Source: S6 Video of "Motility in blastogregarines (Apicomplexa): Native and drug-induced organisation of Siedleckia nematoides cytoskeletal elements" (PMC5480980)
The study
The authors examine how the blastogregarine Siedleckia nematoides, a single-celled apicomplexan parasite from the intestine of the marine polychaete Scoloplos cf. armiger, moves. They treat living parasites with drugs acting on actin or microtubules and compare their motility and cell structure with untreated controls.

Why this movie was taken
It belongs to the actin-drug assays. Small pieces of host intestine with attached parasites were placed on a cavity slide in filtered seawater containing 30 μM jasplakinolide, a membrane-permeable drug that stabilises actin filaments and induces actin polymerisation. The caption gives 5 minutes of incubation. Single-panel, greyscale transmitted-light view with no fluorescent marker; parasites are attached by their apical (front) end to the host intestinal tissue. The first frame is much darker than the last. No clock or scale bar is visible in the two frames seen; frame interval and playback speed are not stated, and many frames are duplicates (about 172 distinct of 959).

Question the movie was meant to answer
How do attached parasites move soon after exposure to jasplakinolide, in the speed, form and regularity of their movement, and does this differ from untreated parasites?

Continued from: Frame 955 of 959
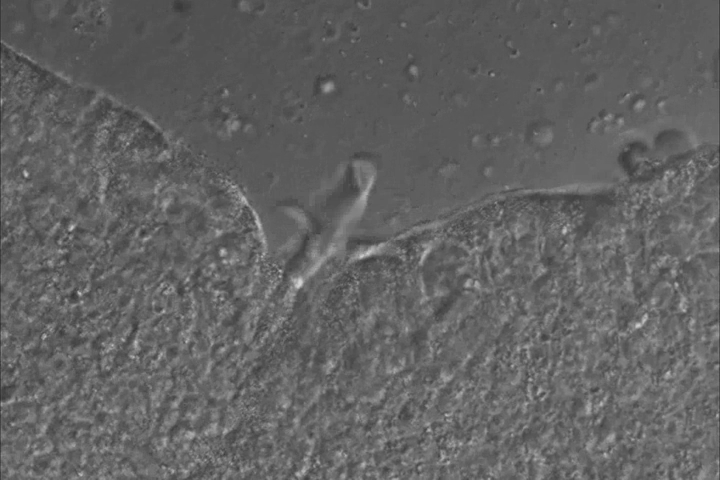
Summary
*Siedleckia nematoides* anchors its apical end in host gut and swings its free body, probably by means of subpellicular microtubules beneath an actin-containing cortex. Here, in jasplakinolide, at least three parasites probably share one cleft and keep moving throughout. The main long cell recoils toward the first lobe, stands upright, leans over the opposite lobe and recoils again, about every 62 frames (upright near frames 303, 365 and 433; less exact after frame 500). A second long cell arches over the opposite lobe, moves the bend outward, flicks its tip up as a crescent and extends. It repeats this about every 70 frames from beginning to end (crescents near frames 359, 427, 495, 847 and 921). A short third body bends without a clear rhythm. From about frame 519 the focal plane shifts and the main cell's recoil is not seen for a while, but it returns near frames 705, 769 and 887. Slow drift of tissue and particles cannot account for these fast strokes. Repeated recovery argues against a locked cortex or lasting contraction. Forces and actin are not visible.

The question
The movie answers form and regularity, but not speed. Soon after exposure to jasplakinolide, attached parasites still bend, recoil, probably twist, and extend, and the two long cells beat regularly. Neither stiffening nor a lasting one-sided range is evident. In the study's untreated seawater movie, two attached cells also bend, coil and twist rhythmically, about every 4.2 and 6.8 seconds by its clock. Form and regularity therefore look broadly similar, though so few cells cannot exclude a modest change. If this movie plays in real time at 25–30 frames per second, its cycles last about 2–3 seconds, faster than those two cells. That playback rate is an assumption, and size, temperature and individual differences also matter. In eugregarines, jasplakinolide first raised gliding speed and stopped movement only later (PMC3849649), so an early increase is plausible but not shown here. Nothing in the images reports that the drug entered these cells.

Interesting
1. Neighbours in one cleft keep different rhythms. The main cell stands upright about 28 frames after the other's crescent near frame 177, a few frames after it near 365, and together with it near 495. I am confident of the second cell's period and fairly confident of the drift; overlap and refocusing limit later assignments. Each cell probably times its own beat, with coupling too weak to lock them. Comparing isolated and crowded cells would test that.

2. The second cell's arch moves toward the free tip in every clear stroke (frames 479–501, 831–853). This suggests sequential activation along the cortex, perhaps sliding or local stiffness change in the microtubule layers. Confidence is good for the outward shift, low for mechanism, because its base is often out of focus. Tracking curvature in one labelled cell, with and without microtubule drugs, would test it.

3. Bodies alternate between broad paddles and slender profiles, with ends that appear turned over (frame 955). Flattened cells may combine bending with torsion. Confidence is moderate for twisting, low for mechanism; overlap can mimic it. Surface beads tracked in three dimensions would measure torsion.

